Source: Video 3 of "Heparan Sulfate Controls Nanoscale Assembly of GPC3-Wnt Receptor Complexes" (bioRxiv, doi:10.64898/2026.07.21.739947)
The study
GPC3 is a heparan sulfate proteoglycan held in the plasma membrane by a GPI anchor and highly expressed in hepatocellular carcinoma. The authors use confocal imaging, photobleaching, single-molecule tracking and MINFLUX nanoscopy to study how it is arranged and moves on cultured human hepatoma cells, and how this relates to Wnt3a signalling.

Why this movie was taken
It is the long-term live view of GPC3 in whole cells. The cells are Hep3B-SC22 (Hep3B with the GPC3 gene knocked out) stably expressing GPC3 tagged with EGFP; no drug or ligand treatment is mentioned. Green is EGFP-GPC3, the only channel; there is a single panel. Nikon SoRa spinning disk confocal, 60x objective, images denoised after acquisition. One frame every 15 min for 55 h (221 frames); no clock is printed. Scale bar 10 µm. The caption does not state the focal plane or whether frames are projections.

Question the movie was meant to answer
How is GPC3 distributed in the cell, and does that distribution change over time?

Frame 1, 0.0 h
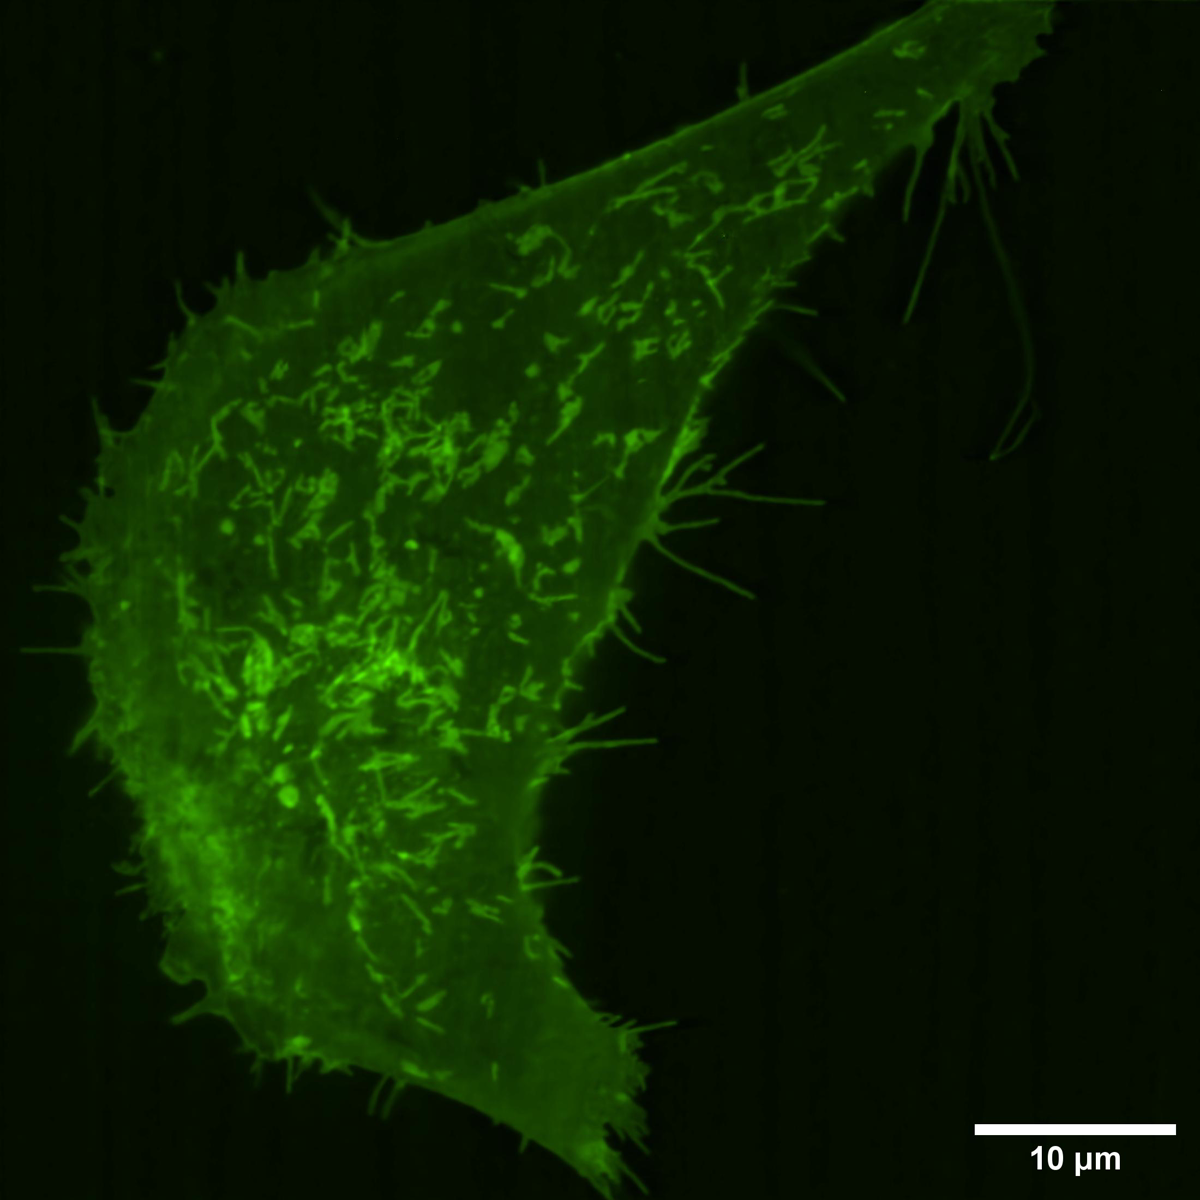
Glypican-3 sits on the outer face of the plasma membrane, its core protein held by a GPI lipid anchor and carrying heparan sulfate chains that can bind ligands such as Wnts. It is made and glycosylated in the ER and Golgi, delivered to the surface, and in other work is known to be endocytosed. Because these Hep3B cells lack their own GPC3, EGFP reports only the reintroduced protein. Over 55 hours the movie asks whether that protein keeps its arrangement as the cell remodels its surface.

At the start, GPC3 covers the whole cell, with a diffuse membrane signal reaching the tips of thin, filopodia-like processes along the margin; some of the longest could be retraction fibres. The spread cell draws into two extended ends joined by a smooth concave edge, as expected of a contractile cortex strung between adhesions. Across the cell body, GPC3 is brightest in short rods and curved ridges, a few micrometres long, probably microvilli and membrane folds lying on the surface. Folded membrane packs more area into each pixel, so brightness alone does not prove that GPC3 is concentrated there. Their mitochondria-like shape is probably coincidental, since GPC3 is not expected there. A few round bright bodies may be endocytic or secretory compartments, but one frame cannot separate them from surface swellings.

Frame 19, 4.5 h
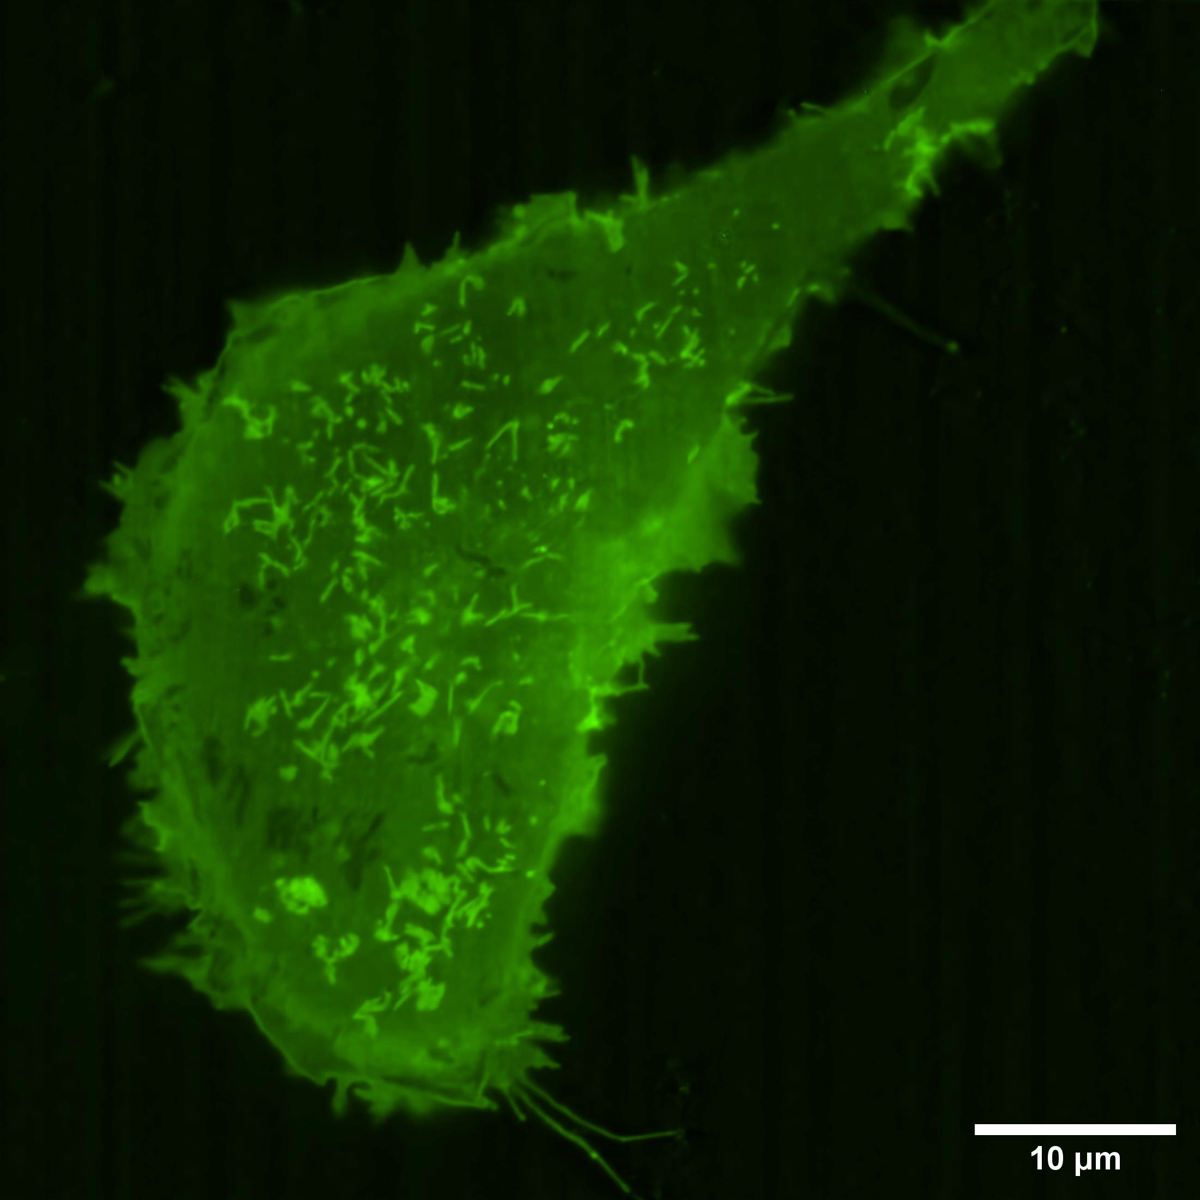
The cell pulls in one end and then spreads along its formerly concave side, while GPC3 stays over the whole surface. Within the first 15 minutes the lower end withdraws about 5 µm, leaving thin, GPC3-bearing strands anchored where it used to reach, so these at least are retraction fibres. From about 2 h, broader sheets and short spikes largely replace the slender filopodia on the concave side, and by 4.5 h that edge bulges outward, probably through branched-actin protrusion.

The rods crowd into dense mats from 0.2 h to about 1.8 h, then disperse into sparser, shorter pieces. This turnover fits actin-supported microvilli and folds being reorganised. By 4.5 h the diffuse GPC3 signal is roughly half again as bright as at the start and stronger relative to the rods; membrane unfolding or new delivery could contribute.

Dark streaks emerge in the membrane signal between 1.5 and 1.8 h, many near the margin, as the diffuse signal gains on the rods. The optical section may therefore have moved closer to the substrate, where adhesions that exclude bulky GPC3 would show as gaps, though without an adhesion marker this is a guess.

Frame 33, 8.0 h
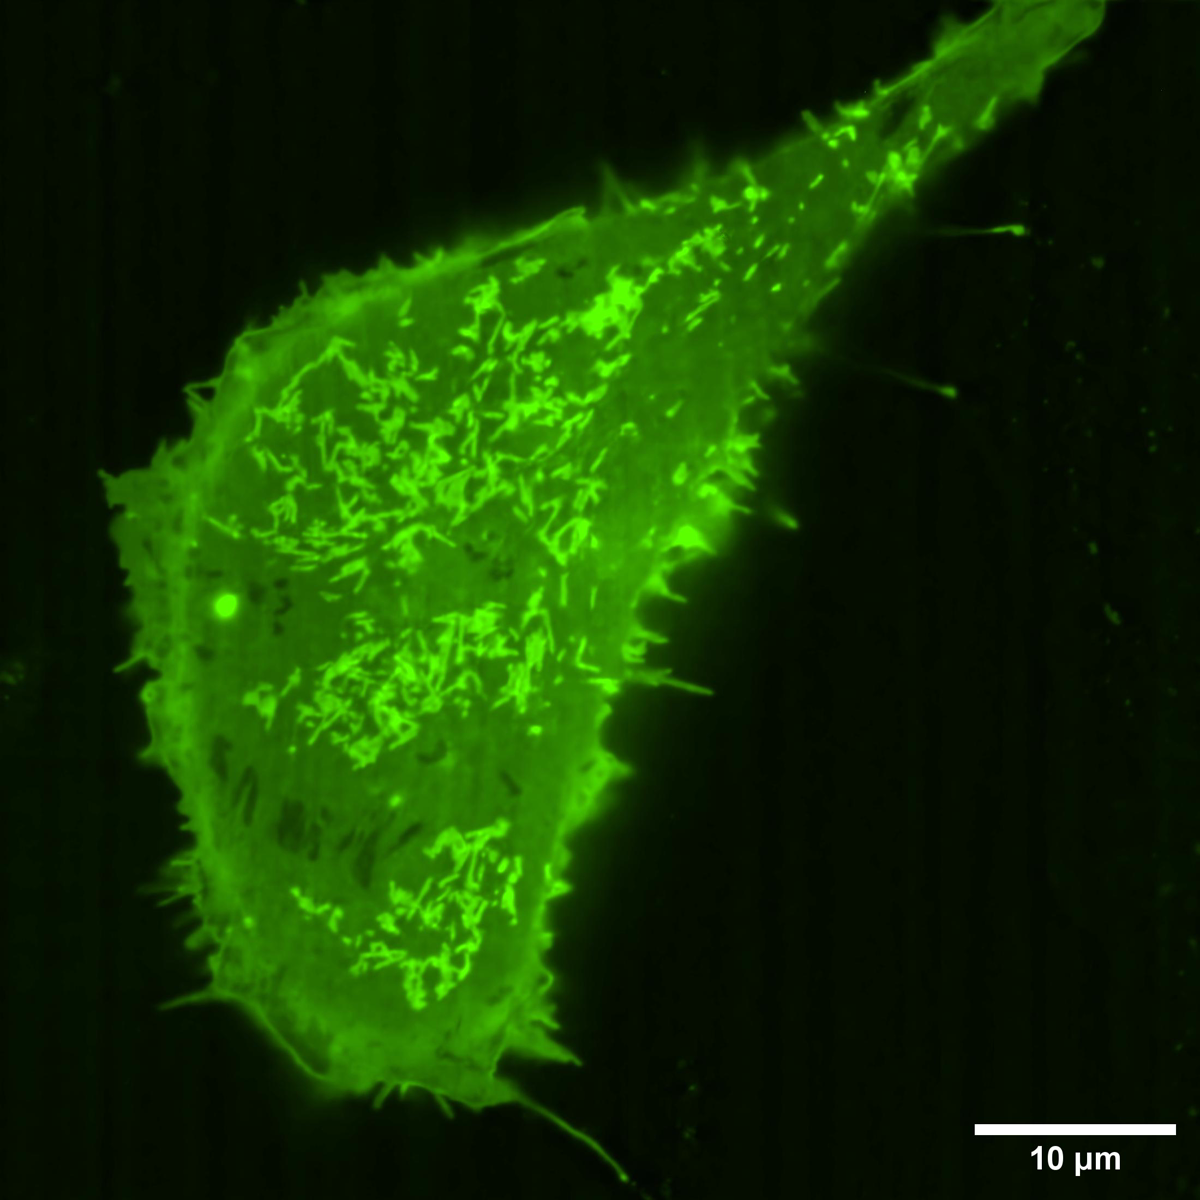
The cell holds its overall shape but keeps rebuilding its surface, and GPC3 follows. The sheet that bulged from the concave side shrinks after 5 h and is gone by about 6.8 h, leaving short spikes, so that protrusion was transient and probably failed to form lasting adhesions.

Over the cell body the GPC3-bearing rods become more numerous and often longer, spread along the neck from about 6.8 h, and by 8 h mass into dense patches with sparse bands between them. Their layout changes so much between frames that individual rods cannot be followed, which fits rapidly turning-over actin protrusions better than fixed GPC3 domains. Diffuse and rod signals both end brighter; more surface GPC3 is possible, but focus could contribute.

The dark streaks near the rear of the wide body, by contrast, stay in nearly the same place throughout. That persistence favours stable substrate contacts, although the curved marks nearer the cell centre are less typical of focal adhesions. One round bright body appears at 8 h, its identity unresolved.

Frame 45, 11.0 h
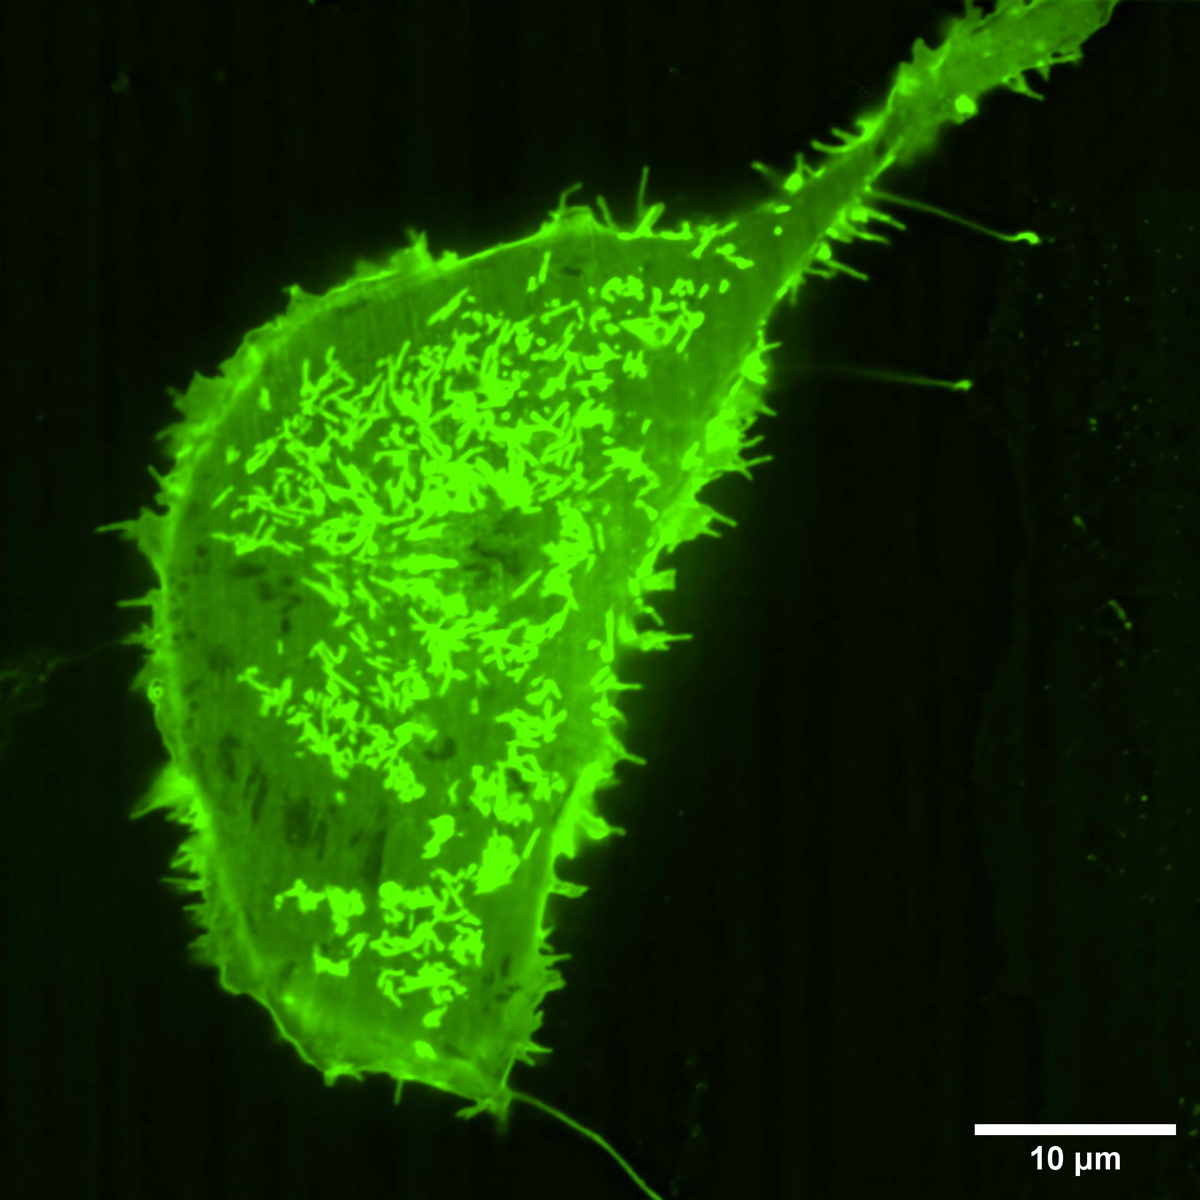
The cell briefly throws up a large fold of GPC3-rich membrane at its wide end. At 10.5 h a crescent about 11 µm across curves around a dimmer centre. It is absent at 10.2 h and only broken remnants are left at 10.8 h, so it lasted under half an hour. That shape and lifetime fit a circular dorsal ruffle, an actin-driven wave of upper membrane that in other cells can close into macropinosomes. Hep3B cells are known to make such ruffles, rounded but broken in places, mostly after growth factors and rarely without them (PMC9264614). I see no clear uptake here. Stacked membrane would make the fold bright without any GPC3 clustering, although a blister or a passing fragment is possible. Smaller compact patches at 10.0 h may be lesser ruffles.

By 11 h the GPC3-bearing rods are thicker and denser, filling much of the gaps between patches, as if the surface now holds more folded membrane. Meanwhile the neck narrows and loses most of its rods, probably through contraction. The two thin strands beside it keep their tips nearly fixed, supporting anchored retraction fibres. The dark streaks also persist. The round body seen at 8 h is gone by 8.2 h, so it was short-lived or moved away.

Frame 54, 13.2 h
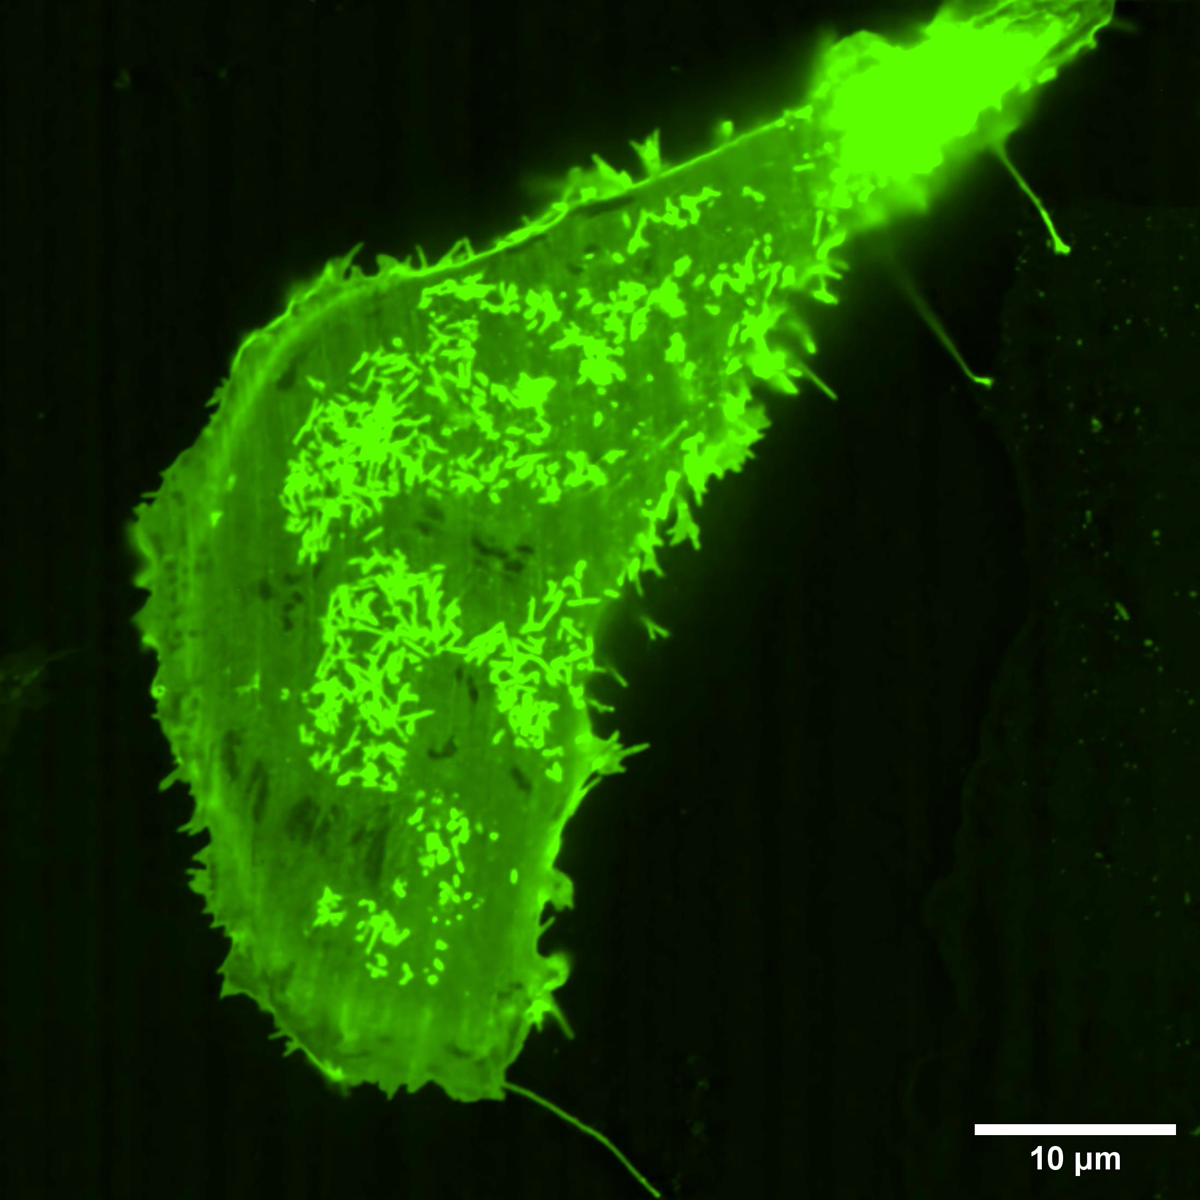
The cell enters a burst of large-scale membrane folding, carrying GPC3 into sheets far bigger than the earlier crescent. A broken ring about 15 µm across surrounds a clear centre at 11.5 h. By 11.8 h irregular sheets cover the half nearer the neck, and by 12.0 h the largest patch lies toward the opposite end. This recurrence and rapid relocation favour actin-driven dorsal ruffling over the blister or passing fragment I considered earlier. Whether one wave travels or new ones start cannot be told at 15-min spacing.

As these sheets subside, GPC3-rich membrane piles up in the neck from 12.5 h, becoming a thick, hazy mass by 13.2 h. The neck widens, so its earlier narrowing was reversible. Ruffling, or cell contents pushing into the neck, could explain this; the signal is saturated, so GPC3 enrichment cannot be judged.

Rods remain in separate patches, short and sparse toward the rear. The dark streaks persist there, suggesting the ruffles reshape mainly the upper surface while basal contacts hold.

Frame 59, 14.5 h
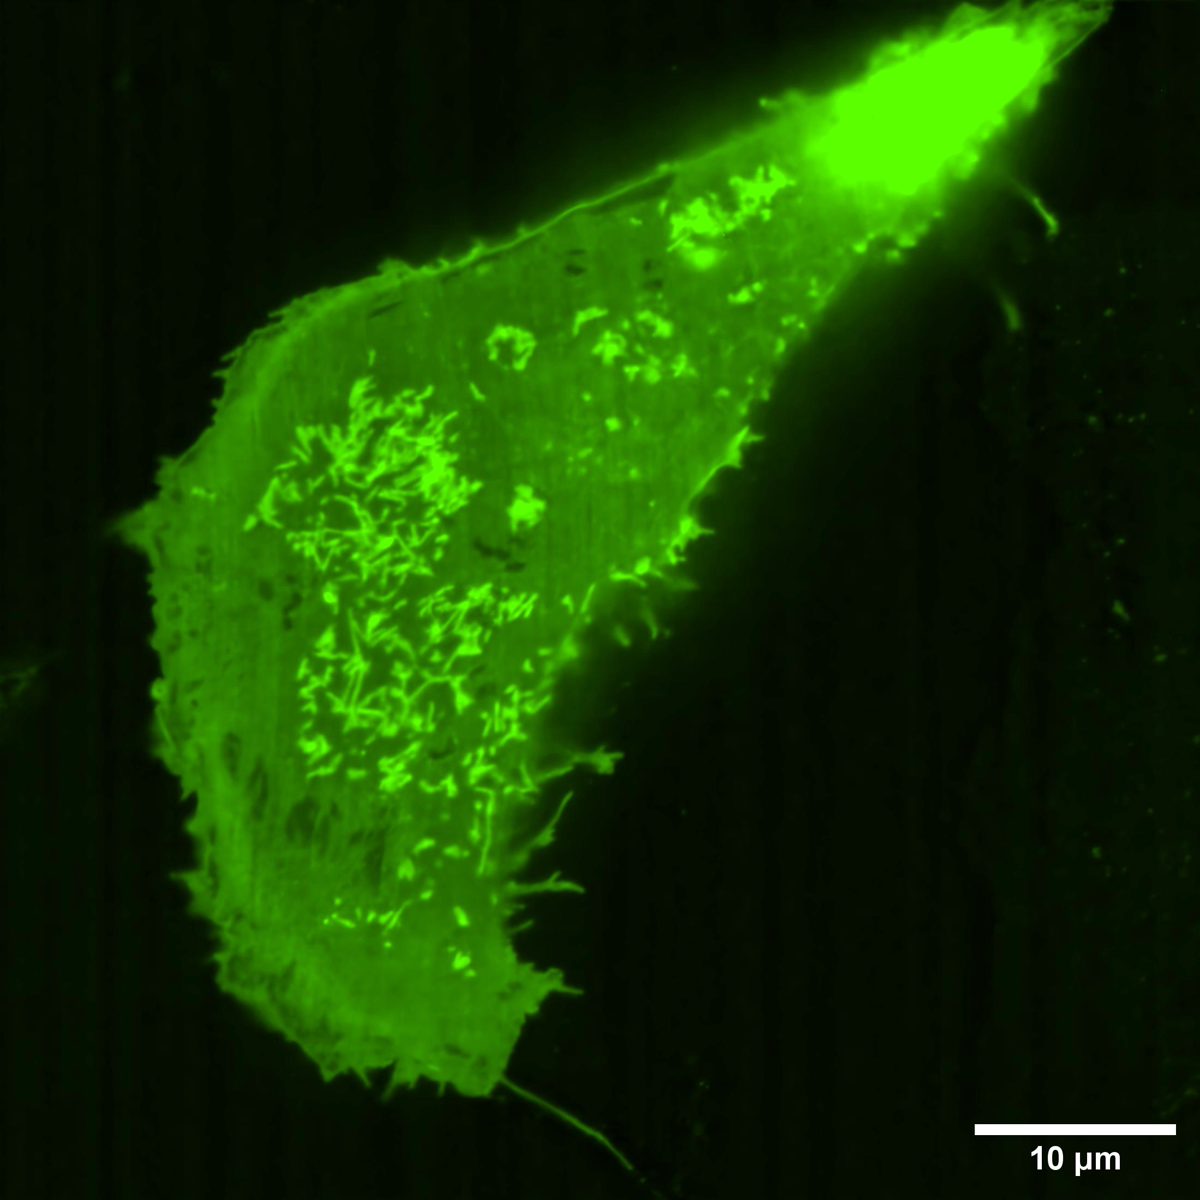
The cell clears GPC3-bearing folds from the half nearest the neck while keeping them over its wide body. Rods there break into patches by 13.8 h and mostly vanish by 14.0 h. A few clusters return, including a ring about 2 µm wide at 14.5 h, perhaps a small ruffle or cup. The diffuse GPC3 signal remains across the cleared area, so the folds have probably flattened or been drawn elsewhere without stripping the membrane of GPC3. The neck mass, by contrast, persists and smooths out. Its lasting haze suggests the cell has become tall there, more than a brief ruffle would explain.

By 14.5 h the lower concave edge has retracted a few micrometres, leaving GPC3-positive spikes. One neck strand gives way: its tip shifts after 14.0 h and its visible part curls, as if an anchor had released. The central dark streaks hold. A round body about 1 µm across near the neck at 14.0–14.2 h lacks a clear lumen, so uptake remains unproven.

